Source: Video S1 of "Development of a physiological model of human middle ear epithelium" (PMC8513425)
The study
The authors grow primary human middle ear epithelial cells, taken from one fetal donor (14 post conception weeks), on collagen-coated porous transwell membranes. The cells are first expanded under medium, then their apical surface is exposed to air (air-liquid interface) for about 4 weeks. The cultures are then examined by microscopy, antibody staining, electron microscopy and electrical measurements, and used for a pilot virus challenge.

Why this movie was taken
It is part of the basic description of the living culture after the air-liquid interface period. It is a single greyscale panel of conventional transmitted light microscopy, with no fluorescent marker or stain described and no treatment mentioned. The black strips at left and right are borders, not sample. Frame interval, playback speed, magnification and scale are not given for the movie, and no clock or scale bar is visible in the first and last frames.

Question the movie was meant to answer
What does the living cell layer look like, and is there any movement in it; if so, what kind and where?

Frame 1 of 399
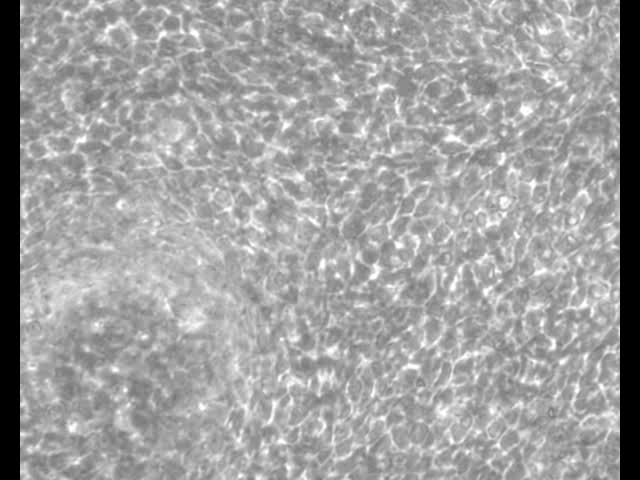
The cells form a confluent living sheet, grown from human fetal middle ear epithelium and held at an air-liquid interface for about four weeks. In the native middle ear, basal cells renew the lining, secretory cells supply mucus and antimicrobial proteins, and ciliated cells, densest toward the Eustachian tube, sweep fluid and trapped microbes toward the pharynx. Apical junctions seal the sheet. In other airway epithelia, exposure to air drives basal cells to differentiate into these types, and mature motile cilia beat several to more than ten times per second. The movie tests whether this culture has gained such activity, and whether it occurs everywhere or in patches.

Here the cells pack as tightly fitted polygons without open gaps, some drawn out along a shared direction, as expected of a continuous epithelium. The contrast is refractive, so bright borders mark cell edges but do not prove sealed junctions. In one broad rounded area, outlines blur and the surrounding cells seem to curve around it; the sheet is probably thicker or raised there, though a fold or mucus could look similar. Small round bodies among the cells may be vacuoles, secretions or shed cells. Individual cilia are not resolved, and a single frame cannot show beating.

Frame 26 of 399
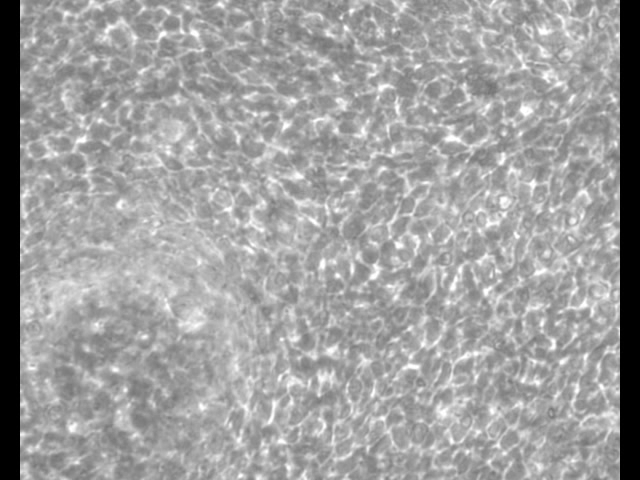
The epithelium is already active: scattered groups of cells shimmer rhythmically on a sheet that otherwise stays still. At least a dozen patches, each one to a few cells wide, change back and forth repeatedly in these frames. Some lie in the flat sheet above and beside the raised area, others inside it. Cells between the patches barely change, so drift, focus or sheet-wide flicker cannot explain it. Anchored, repetitive, cell-sized motion is most probably produced by tufts of motile cilia, although single cilia are not resolved. In the strongest patch a cycle takes about four to five frames, but a new picture arrives only every second frame, so real strokes could be faster.

The same cells keep the same neighbours, with no division, extrusion or sliding. Mature epithelia generally rearrange over hours, so this says little about whether they can migrate. The raised area also stays put, which favours a fixed thickening or fold over drifting mucus. The small round bodies are not carried away, so they are probably inside cells or stuck down.

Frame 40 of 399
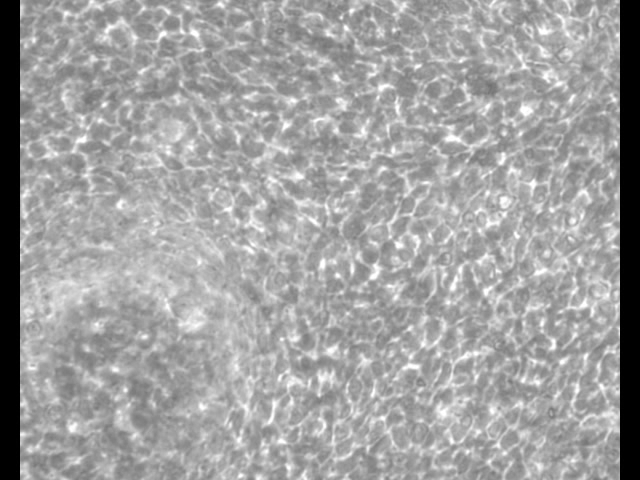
Ciliated patches, as I read them, keep working while the epithelium holds its cells and neighbours in place. In the flat sheet above and to the side of the raised area, the strongest patch, two to three cells across, brightens and darkens about three times. Its surroundings keep their borders. A patch inside the raised area swings just as clearly, so the activity is not confined to the sharply focused part of the sheet.

Between successive pictures these patches change about ten times as much as quiet cells do. That contrast fits tufts bending back and forth above anchored cells, altering the light path without moving the cell body. The quiet cells between are probably secretory or basal cells, or ciliated cells that are immature or out of focus, but nothing here labels cell type.

The small refractile bodies stay put. They may lie inside cells or be held by mucus, and separate tufts can beat without producing coordinated flow.

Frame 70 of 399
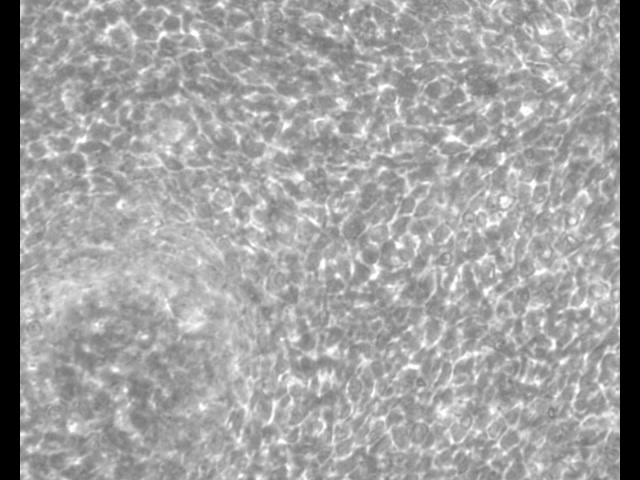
The ciliated patches do not share one rhythm. In the flat sheet, the strong patch above and beside the raised area completes a cycle in about four to five frames, while an isolated rounded cell farther from it takes about seven. Different rates in anchored cells are what independent dynein-driven beating would give. In gerbil Eustachian tube, too, individual ciliated cells beat at different rates and with different patterns (PMC4055728). A lamp flicker or compression cycle would instead impose one common rhythm, and would reach the quiet cells as well.

The activity therefore most probably comes from motile cilia. The sampling leaves the absolute rate open, since a faster stroke can look slower when too few pictures catch it.

Cells, neighbours, the raised area and the small refractile bodies keep their places. The beating patches are moving no visible material across the surface, perhaps because they are separate and not coordinated over the whole sheet.

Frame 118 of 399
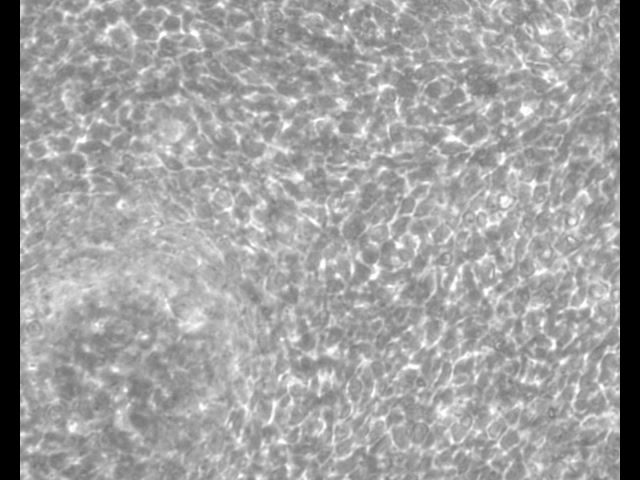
Beating continues both around and inside the raised area, while that area keeps its shape. Patches within it flicker back and forth through this interval, including a curved bright band and cells nearer its far edge, yet the streaks along its rim and the bright patch inside it hold position. So the surface of this structure probably carries ciliated cells, even though its outlines are blurred.

In other fluid-transporting epithelia, pumped fluid can collect under the sheet and lift it into a dome that swells or shrinks slowly. I see neither, but the recording is probably too short to exclude a dome, so a multilayered mound, a fold and a dome all remain possible. The rapid local changes are not dome movement, since they reverse within a few frames and leave the outline fixed.

Cells keep their neighbours and the small refractile bodies hold their places, so the beating still produces no visible transport.

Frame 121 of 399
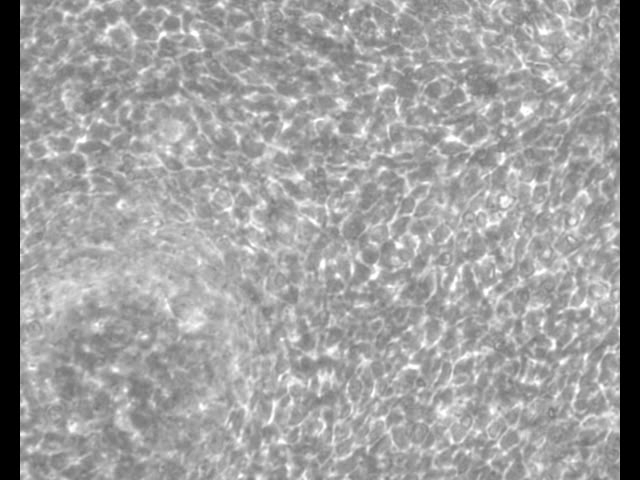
These few frames catch the ciliated patches within a stroke, but are too brief to show a whole cycle. Inside the raised area, cells along a curved bright band brighten from one picture to the next. The strong patch in the flat sheet also changes, more weakly. Neighbouring borders, the rim and the inner bright patch hold still. Local change over anchored cells, while the rest of the sheet stays constant, fits tufts caught at a new bend.

At the end, fine texture shifts slightly across the whole sheet in a single step. That step is a compression refresh, and differs from the local changes because it reaches quiet cells and beating cells alike.

The small refractile bodies stay in place. The interval is far too short to judge slow cell rearrangement or surface drift, so it adds only that several patches are active at once, and not all at the same point in their stroke.

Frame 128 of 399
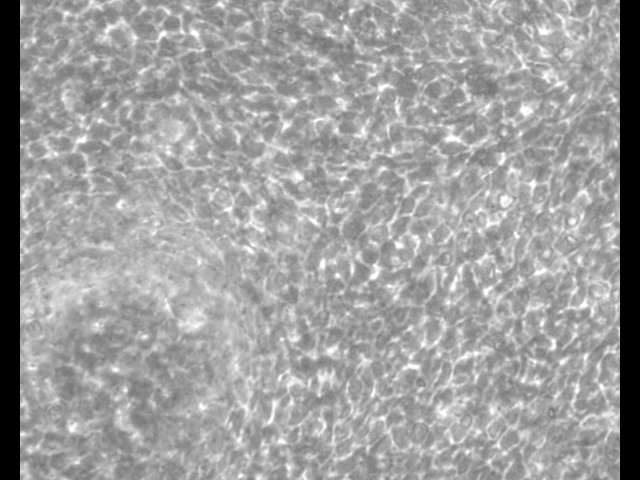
A ciliated cluster in the flat sheet, above and to the side of the raised area, moves back and forth within these frames. A bright point and a faint rounded outline beside it strengthen by frames 124 to 125, fade at 126 to 127 and return more brightly at 128, while the adjoining borders hold. Because the change reverses and recurs within a few frames, cell extrusion or a particle passing once through focus cannot explain it. A tuft changing its bend can, as can mucus or a shed cell rocked by one.

The cluster is not alone. A cell farther along the flat sheet and a band of cells inside the raised area change just as strongly, while the cells between them stay steady.

The raised area keeps its rim, inner bright patch and bright bodies, and cells keep their neighbours. The sheet therefore supplies a stable base on which separate patches beat, without visible displacement of the cells or of the material lying on them.

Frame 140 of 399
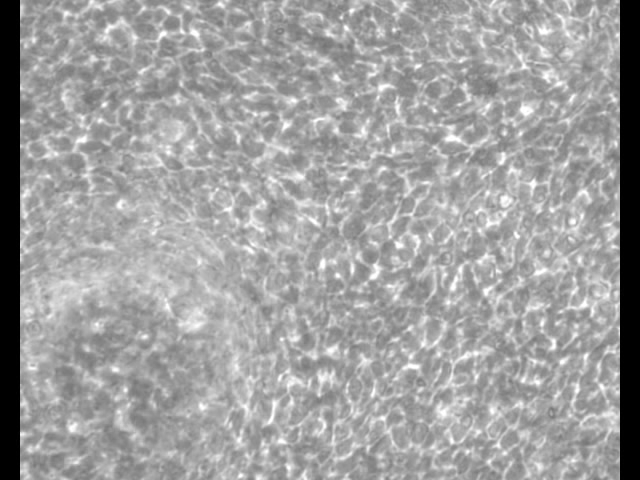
The ciliated cluster in the flat sheet beats visibly over these frames. Its bright point and rounded outline are strong at 128, gone by 130, back at 132, gone again by 134 and back more weakly at 136, while the adjoining borders and bright intercellular spots hold position. The cycle of about four frames then becomes less distinct, leaving darker tissue and a thin diagonal streak at the end. Repeated return to the same two appearances favours tethered motion, most probably ciliary tufts or a rounded shed cell or mucus rocked by them.

A small patch just beside the cluster swings in step with it. Neighbouring ciliated cells in other epithelia can couple through the fluid around them, which is a possible reason, though a shared layer of mucus could also link them.

Elsewhere other patches, including cells inside the raised area, are also active. The cells and small refractile bodies stay put, so the beating drives no visible surface transport.

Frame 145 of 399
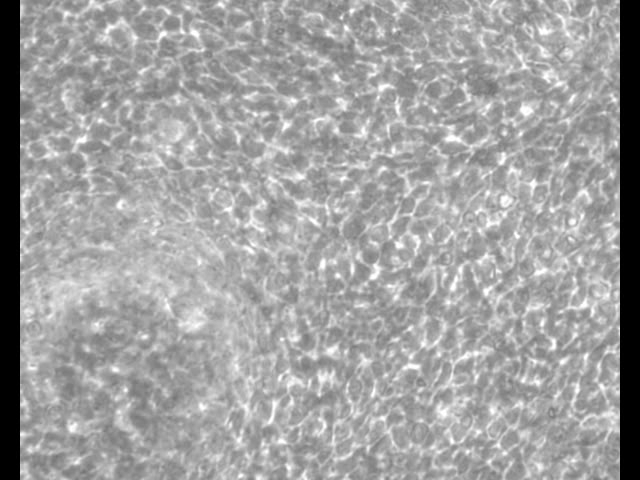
The beating continues even in this short run. The cluster in the flat sheet brightens at frame 142 and darkens again by 144, and a band of cells inside the raised area does the same, each within about four frames. Other patches in the flat sheet change as well. The cells between them stay nearly constant, and all keep their borders and neighbours.

A full local swing in so few frames supports the reading of ciliary tufts beating continuously. It makes a chance particle or a single compression update much less likely, because the motion returns to the same anchored cells. Absolute rate stays unknown without the recording speed.

The raised area keeps its curved rim, inner bright patch, short streak and scattered bright bodies. The changes inside it are therefore surface motion on a fixed structure, not swelling, and nothing is carried along.

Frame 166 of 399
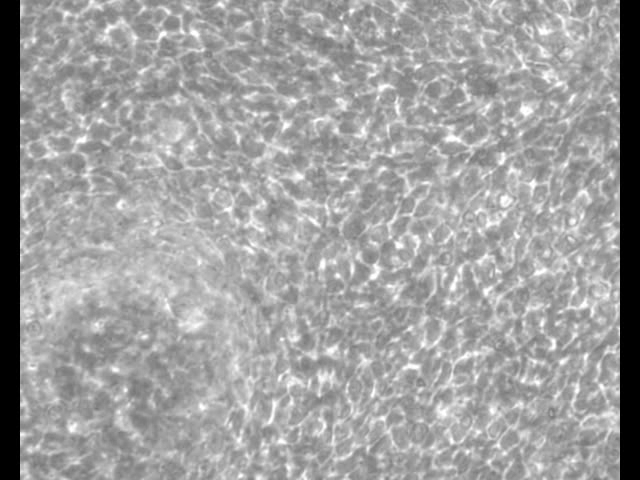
Ciliated patches in the raised area beat as strongly as those in the flat sheet over this interval. The flat cells have crisp borders and the raised area is blurred, so its upper surface probably lies outside the focal plane. Even so, the bending of a tuft changes the light passing through it enough to be followed there.

The active cells remain scattered, with broad quiet areas between them. Ciliated cells are often patchy in other airway cultures, where neighbouring cells stay secretory or basal. Quiet areas could also hide small or defocused strokes, so the active patches give a minimum for how much of the culture is ciliated.

Cells keep their neighbours, and the raised area keeps its curved rim, inner bright patch, short streak and scattered bright bodies, so it neither swells nor collapses. The fixed refractile bodies again give no sign of surface transport.

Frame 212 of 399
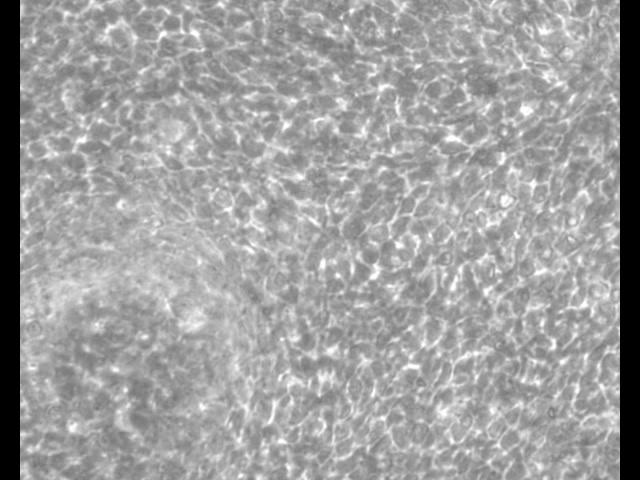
The ciliated patches beat without stopping across this longer interval, and in the same places. The cluster above and to the side of the mound goes through roughly ten cycles, and other patches in the flat sheet and on the mound keep their own rhythms. The finely mottled texture at the cluster by the end is one phase of this motion, not a new state of the cell, since the surrounding borders stay fixed throughout.

Sustained activity needs a steady supply of ATP for the dynein motors and intact axonemes, so these cells are probably healthy and fully ciliated, though only staining or electron microscopy could show that.

Cells retain their neighbours, and the mound keeps its curved rim, inner bright patch and adjoining streak, with no swelling or collapse. The stationary refractile bodies reveal no directed surface flow, although bodies inside cells or stuck in mucus would not report it.

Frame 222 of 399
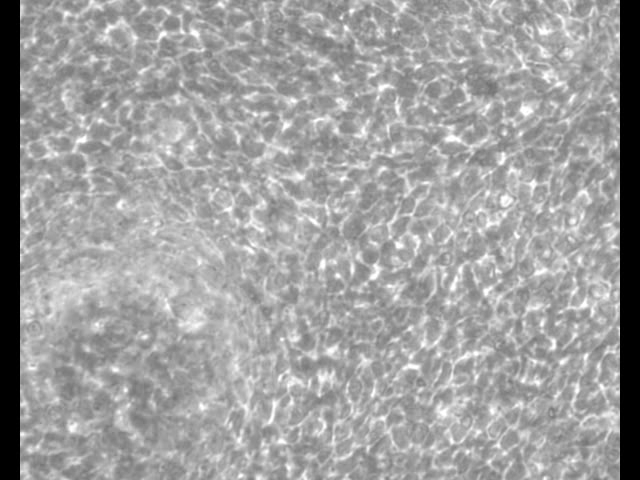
The mottled cluster in the flat sheet keeps changing back and forth rather than simply returning to rest. Its rounded outline brightens and fades over successive pictures and happens to be in a smoother, darker phase at the end, while its borders hold. That rules against a lasting change such as extrusion or mucus settling, and fits tufts that roughen the apical surface optically at each stroke.

Other patches beat at the same time. Cells inside the mound, and several separate ones in the flat sheet, change far more than the quiet cells around them, and they do not all brighten together. The lack of a common phase suggests that distant ciliated cells act independently.

The mound's rim, inner bright patch and adjoining streak hold their shape, and the small round bodies beside it stay put, so the local beating still shows no visible transport across the sheet.

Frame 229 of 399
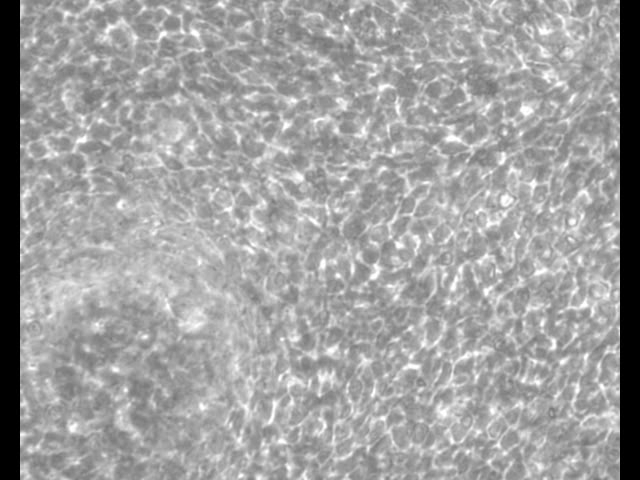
The ciliated cluster above and to the side of the mound shows two clear swings in these few frames. Its rounded, mottled texture brightens at 224, darkens at 226 and brightens again by 228, while the surrounding borders stay fixed. A cycle of about four frames at the same cells is what an anchored tuft, or material rocked by one, would give.

The mound is active too: patches within it alternate on a similar time scale, and so do several places in the flat sheet well away from it. Their textures change locally, without any wave of movement spreading across the quiet cells between. The sheet therefore resembles a set of small separate beating units rather than one coordinated ciliary field.

Cells keep their borders and neighbours. The mound keeps its curved rim, inner bright patch and adjoining streak, and the refractile bodies hold their places, so there is no swelling and no visible surface transport.

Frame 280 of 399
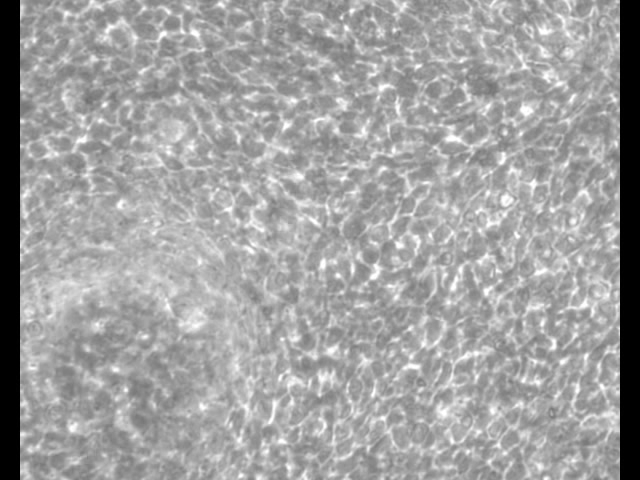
The cluster in the flat sheet beats throughout this interval, about eleven cycles of four to five frames each. Its bright point with mottled, rounded texture and its darker state with a thin diagonal streak are two phases of that motion, so the contrast between the first and last frames is only a difference in timing. Neighbouring borders hold position. The two appearances keep recurring at the same cells, as a tethered tuft, or mucus or a shed cell rocked by one, would make them do.

Many other patches are active through the same period, both across the flat sheet and inside the mound, each fixed to its own cells. A long run at a steady local rhythm is strong evidence for sustained ciliary beating, although individual cilia are still not resolved.

The mound keeps its rim, bright patch and streak, with no swelling or collapse. Refractile bodies stay put, so beating in these separate patches moves no visible material across the sheet.

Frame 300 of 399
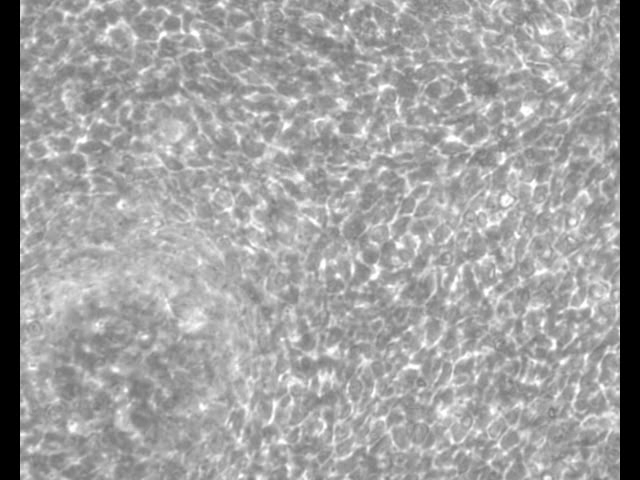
Beating remains strong in the cluster beside the mound and in the small patch next to it, which again move in step. Most other active patches, in the flat sheet and on the mound, also continue. One isolated site in the flat sheet, around a bright slit-like body, falls almost quiet over these frames.

That pause may not be biological. Each cycle there lasts almost exactly as long as two new pictures, so sampling can drift from catching opposite bends of the stroke to catching the same intermediate position, and a working tuft would then seem to stop. A true pause, or a stroke briefly damped by mucus, could look alike. Its neighbours continue, so a general loss of ciliary activity is excluded.

Cells keep their borders and neighbours, the small refractile bodies hold their places, and the mound keeps its curved rim, inner bright patch and adjoining streak. There is still no swelling and no visible surface transport.

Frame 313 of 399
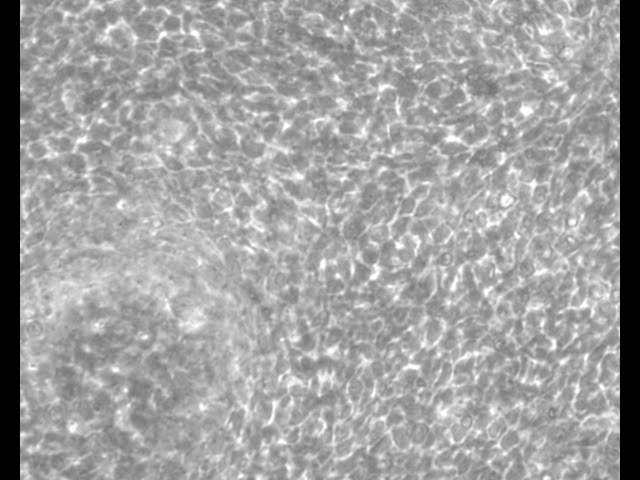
The isolated site around the slit-like body swings strongly again, so its earlier quiet was temporary and could have come from sampling in step with the beat. The mound patches, the cluster beside the mound and several others in the flat sheet are also active over these frames. At the same time, a patch on the far side of the sheet above the mound becomes weak.

One patch strengthening while another weakens does not fit a shared flicker. It fits ciliated cells with slightly different rates, each drifting in and out of step with the pictures, though short real pauses cannot be excluded. The wide areas between the patches remain quiet. Lack of motion there need not mean immaturity, since secretory and basal cells can maintain a lining without moving visibly.

Cells keep their borders and neighbours, the mound keeps its curved rim, inner bright patch and adjoining streak, and the small refractile bodies hold their places.

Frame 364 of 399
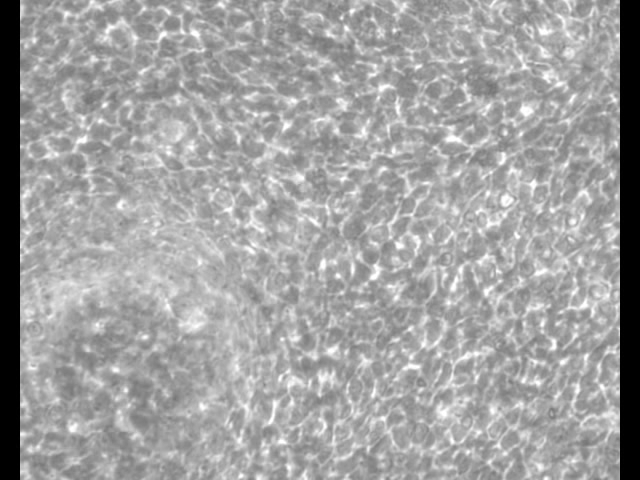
The sheet stays fixed while its ciliated patches go on beating through this longer interval. Cells beside the mound keep the same borders and neighbours, including the chain of sharply outlined polygons and the rounded dark cells next to it, so there is no sliding, division or extrusion. The slightly darker, mottled spot at the end lies at the beating cluster, and is one phase of a rhythm it repeats about eleven times here. The other patches, including those on the mound, keep their positions and continue as well.

The small round bodies neither burst nor travel. If some are secretory vacuoles, they show no visible discharge, although in other mucosal epithelia single mucin granules are usually too small to follow at this detail. Bodies beside a beating patch can brighten and dull without moving away, as if held down.

The mound holds its shape, with no swelling or collapse. The culture looks like a stable lining with local ciliary activity and no demonstrable surface transport.

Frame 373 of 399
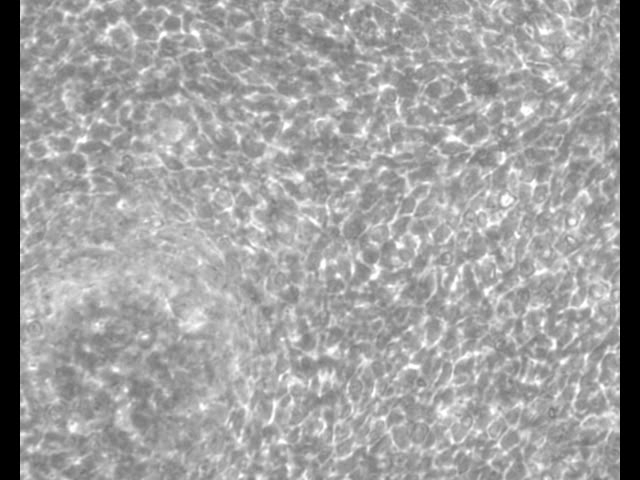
Ciliated patches inside the mound continue to beat while its rim stays still. Cells in the darker centre and toward the far edge alternate over these few frames, and so does the cluster in the flat sheet. The curved streaks bordering the mound show no rhythm of their own, so this belt is either poorly ciliated or too far from focus to report it.

The streaks keep their spacing and curvature. If they are the edges of elongated cells, these cells are probably packed or stretched around the mound. In other epithelia, cells next to a dome or multilayered ridge can lengthen along its edge as the sheet adjusts to the curvature. The arrangement shows no active pulling or relaxation here, so it is more likely a settled feature of the culture than a response under way, though such remodelling usually takes far longer than this interval probably covers.

Cells keep their neighbours, and the refractile bodies stay put.

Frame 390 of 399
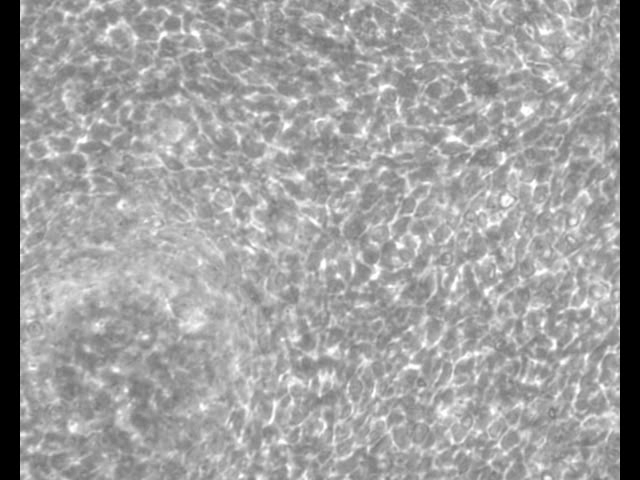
A small round body in the flat sheet, well away from the mound, is being rocked in place, most probably by cilia beside it. Its centre brightens and dulls in turn at almost every new picture, a cycle of about four frames, and it is simply in its dull phase at the end. The body does not travel. Tissue next to it beats at the same rate, so a shed cell or secretion attached over a ciliated patch is the likeliest reading, with a vacuole inside the moving cell also possible. Steady alternation excludes the idea of a vacuole emptying.

Other patches, on the mound and around it, continue to beat. Cells keep their borders and neighbours, and the mound keeps its curved rim, inner bright patch and adjoining streak, so I see no rearrangement, swelling or surface transport.

The sheet behaves as a cohesive lining, probably held by its cell contacts. Cell identity still needs tubulin staining or electron microscopy, and barrier function needs electrical measurements.

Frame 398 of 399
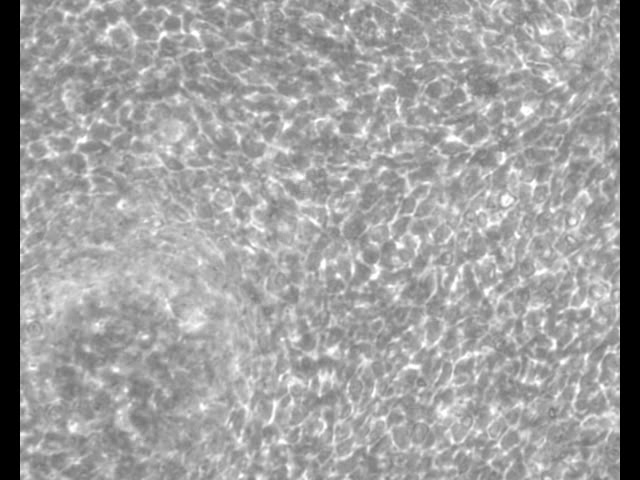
The epithelium ends the movie as it began, a continuous sheet with the same borders and neighbours and with its ciliated patches still beating. The small round body that looked dull at frame 390 goes on alternating as it is rocked in place. The cluster beside the mound, other flat-sheet patches and cells on the mound also continue. The mound holds its rim, bright patch and streak, without swelling or collapse.

Across the movie, activity stays at the same scattered cells, and each strong site keeps its own rhythm, with apparent cycles of about four to seven frames. This makes motile cilia by far the likeliest cause. Two bright bodies in the flat sheet also change their appearance slowly, without rhythm and almost without shifting, perhaps by settling or tilting.

Nothing visible is carried across the surface. The beating patches may be too few or too poorly aligned with one another to clear it, or there may be no free material here to show a current.

